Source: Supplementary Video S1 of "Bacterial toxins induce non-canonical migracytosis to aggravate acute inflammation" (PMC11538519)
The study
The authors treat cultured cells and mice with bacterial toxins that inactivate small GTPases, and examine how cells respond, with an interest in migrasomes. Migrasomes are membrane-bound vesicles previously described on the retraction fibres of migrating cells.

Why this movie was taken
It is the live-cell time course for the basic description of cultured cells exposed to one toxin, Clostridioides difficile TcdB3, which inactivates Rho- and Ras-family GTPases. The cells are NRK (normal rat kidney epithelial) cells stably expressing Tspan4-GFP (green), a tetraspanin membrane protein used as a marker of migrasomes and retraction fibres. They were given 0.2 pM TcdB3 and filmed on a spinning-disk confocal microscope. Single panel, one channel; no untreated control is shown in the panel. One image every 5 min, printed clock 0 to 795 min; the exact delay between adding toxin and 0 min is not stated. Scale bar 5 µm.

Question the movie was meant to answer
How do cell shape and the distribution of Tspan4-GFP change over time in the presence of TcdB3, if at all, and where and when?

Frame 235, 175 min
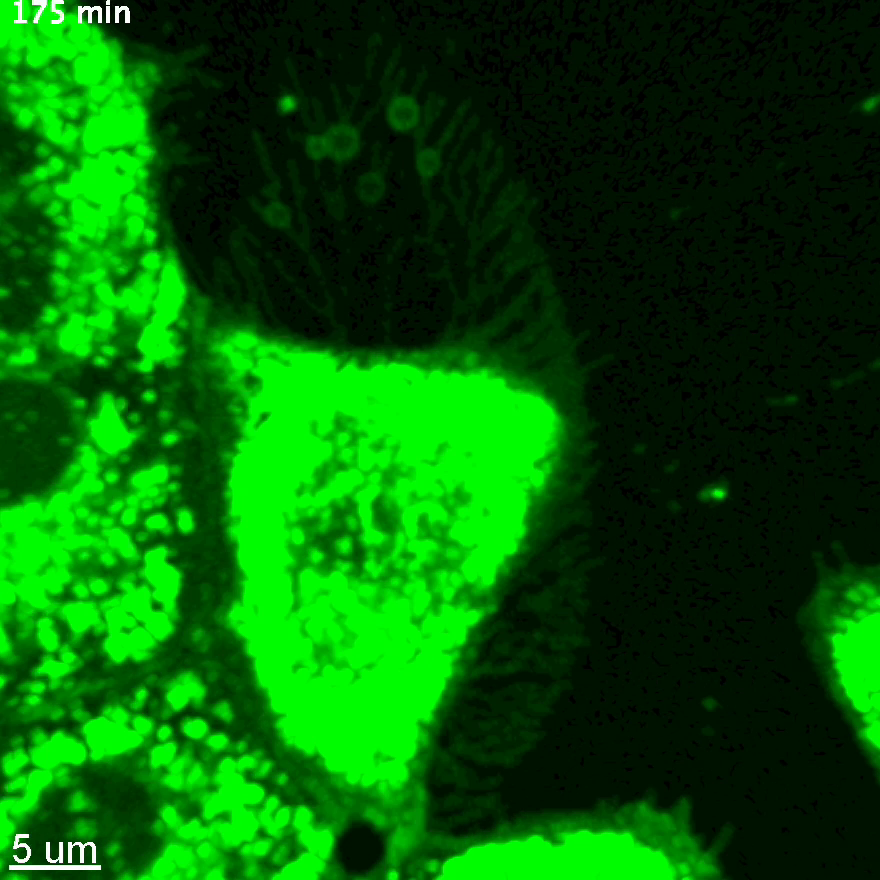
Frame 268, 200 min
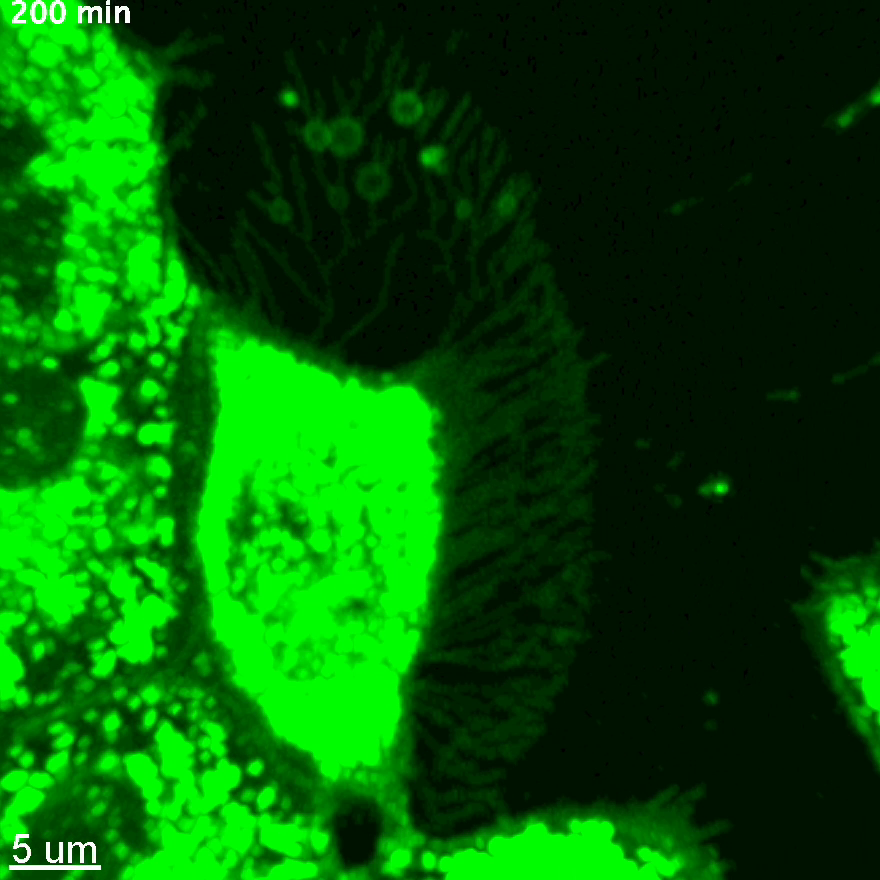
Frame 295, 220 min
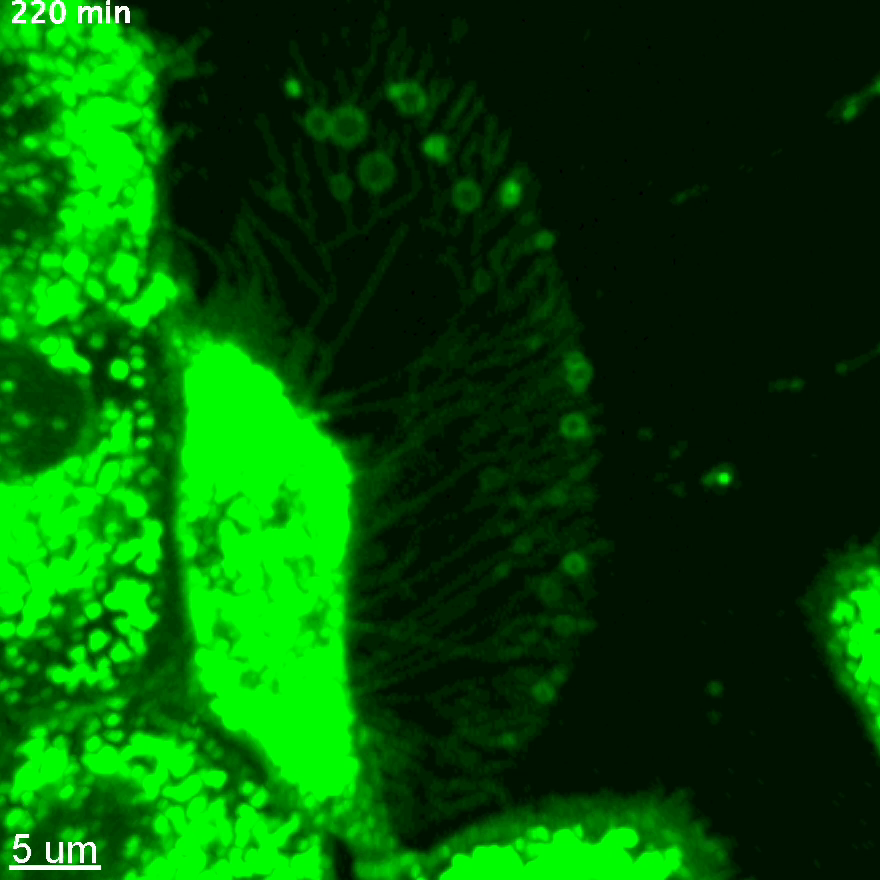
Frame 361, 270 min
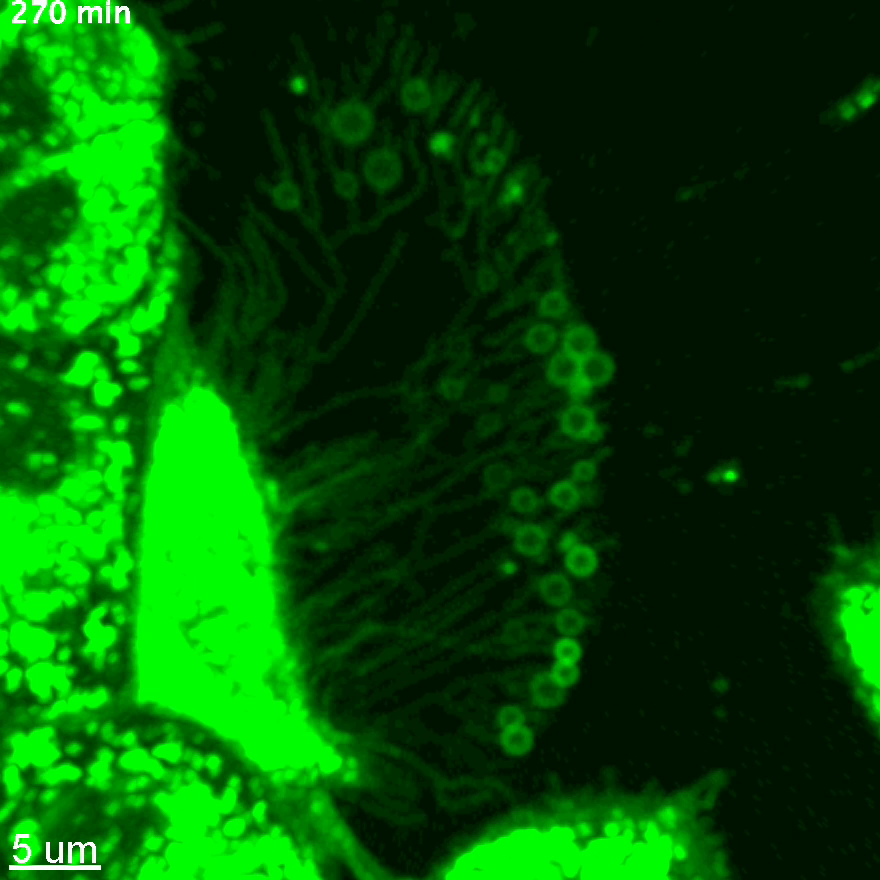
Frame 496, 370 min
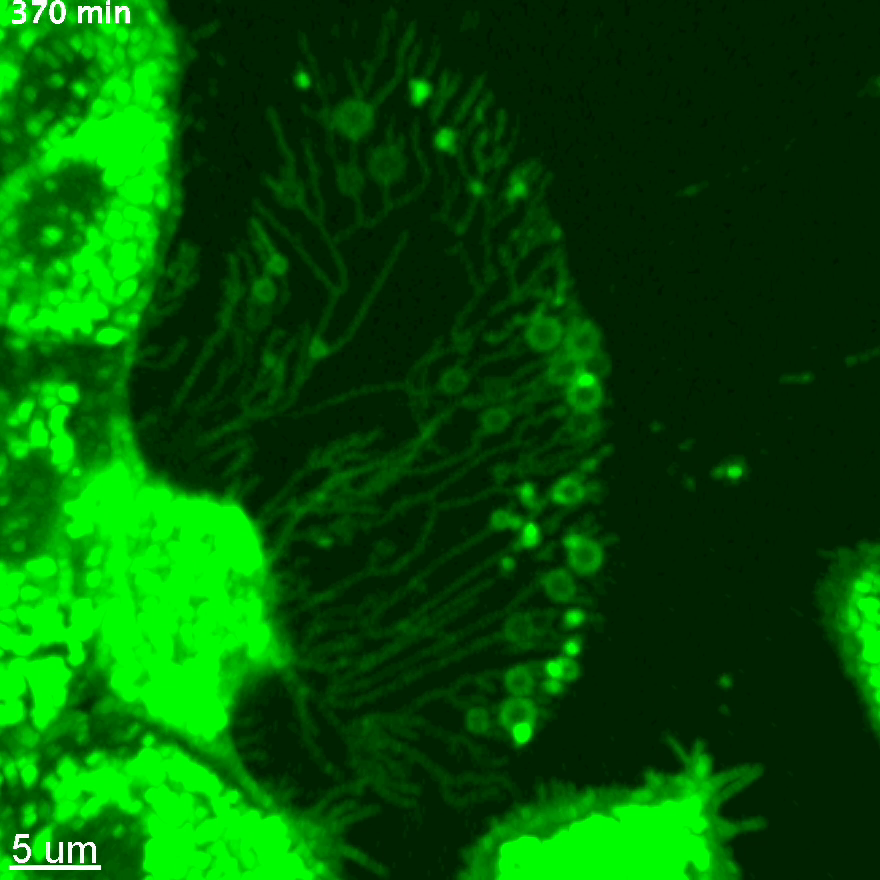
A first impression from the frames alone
Hollow migrasome-like vesicles switch abruptly, one at a time, to compact bright spots. Seen: individual Tspan4-GFP-rimmed vesicles stay hollow, then become small bright spots, several within one 5-min interval (165-170, 585-590 and 780-785 min), while vesicles nearby in the same plane stay hollow. My notes found no fall in footprint signal, but display saturation limits this. Inference: the vesicle loses volume but keeps its membrane, for example by leakage, osmotic collapse, pore opening or folding. A sudden end state of this kind is not explained by the background and would matter for release of migrasome contents. A change in vesicle height could mimic it.

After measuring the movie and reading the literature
Toxin-induced hollow vesicles suddenly collapse into bright dots
In one toxin-treated cell, 17 of 26 followed hollow bubbles on its abandoned fibres each collapsed within five minutes into a small bright dot that did not refill, which the source paper already reports as migrasomes bursting and leaving dot-like remains.

What this movie cannot show comes first: there is no dye inside or outside the vesicles, no z-stack and no untreated control, so rupture, content release and the toxin's role in the collapse are untested here.

A cell poisoned with TcdB3 shrinks and leaves a fan of retraction fibres carrying hollow, Tspan4-GFP-rimmed vesicles, the migrasomes. The first reader noticed that these turn abruptly into compact bright spots. That is correct for most of those I followed: 17 of 26 hand-seeded vesicles of this one cell switch within a single 5-min interval, from 170 to 735 min. Of the other nine, one more switches near 785 min beside an older dot, one becomes a faint dot, one changes slowly, two disappear without a dot, three stay hollow and one dims at the end.

The radius drop exceeds earlier fluctuation in 15 of 17; in two crowded vesicles it barely does. In 12 fairly isolated vesicles the outer radius goes from about 0.87 to 0.49 um, limited by blur. Still-hollow neighbours do not change (108 pairs), and fibre contrast is steady at 16 of 17 events, with a 13% shift at 170 min. None of the 17 dots refills, and event times are no more clustered than chance. The reader's "several in one interval" is therefore not supported for the intervals named.

In-plane membrane signal after collapse is a median 1.16 times that before, but it fell slightly in 4 of 12, and 10 of 17 dots contain clipped pixels. The expected larger rise in larger vesicles was not significant (P=0.08). Membrane retention is therefore likely, not proved.

The simplest explanation is that the vesicle opens, loses its volume and crumples into a dot that stays on the fibre. Fast draining without rupture would look the same at this frame rate, and tilting is unlikely but not excluded for any single vesicle.

This is already in the source paper. It says the migrasomes "would burst and release the ingredients, leaving dot-like remains", lasting minutes to six hours, and cites this video. Fig. 1f ends with panels at 620' and 625', corresponding to clock 585 and 590 min, when one large vesicle collapses. Figs 2-3 and Supplementary Figs S1, S2, S5 and S6 add no burst data. Reviews describe rupture or leakage of ordinary migrasomes. Video S2 cannot test it. Only modest measurements are left as new.

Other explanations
1. Tilt or z movement showing only a cap (about 8%). For: no z-stack; focus proxy shifted 13% at 170 min; T vanishes as if detached. Against: 17 dots never reopened while adjacent rings and fibres stayed in focus.
2. Osmotic shrinkage or fluid loss into the fibre without rupture (about 9%). For: membrane signal is mostly kept; no dye test separates it from rupture. Against, weakly: single-interval speed and independent timing; Q alone is slow. A fast drain within 5 min would look the same.
3. Display scaling, drift or splicing (under 1%). Against: neighbours unchanged, unsaturated dots in 7 of 17.
4. A bright vesicle or fragment landing on or growing beside the ring (about 2%). For: B carries a bright rim patch before collapse, Q a growing one, P an older dot. Against: in the 17 the ring itself disappears in the same interval.

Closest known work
Nearest: PMC11538519 (source, opened): same movie, same event, same reading (burst, dot-like remains, varied lifespans). Left over here: only the measured speed, size, independence of timing, lack of refilling and signal bookkeeping.
PMC9023195 (review, passages opened): migrasomes of migrating cells rupture and release contents; no toxin, no hollow-to-dot measurement in the passages read.
PMC9786993 (review, passages opened): mature migrasomes rupture or become leaky.
PMC12408842 (review, passages opened): migrasomes become permeable late, and direct evidence linking leakiness to functional cargo release is lacking; permeability, not collapse.
PMC11473597 (review, passages opened): detached migrasomes are ruptured or engulfed.
PMC11291916 (opened by word search for rupture, leak, burst, permeab: no match).

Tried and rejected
Focus loss (rejected except that 170 min had a 13% shift). Display saturation (cannot explain 7 unsaturated dots). Clustered or coordinated bursts (tested, none: P=0.44 and 0.31). Refilling (tested, 0 of 17). Signal rise scaling with ring size (P=0.009 in a check, lost with better centring, P=0.08). Centre/rim ratio as a detector (unreliable for faint rings). Automatic switch detector in a check mis-timed several events, V by four frames; times corrected by eye. My first report called F unresolved and M and T both fading; denser frames show F becoming a faint dot and T vanishing abruptly.

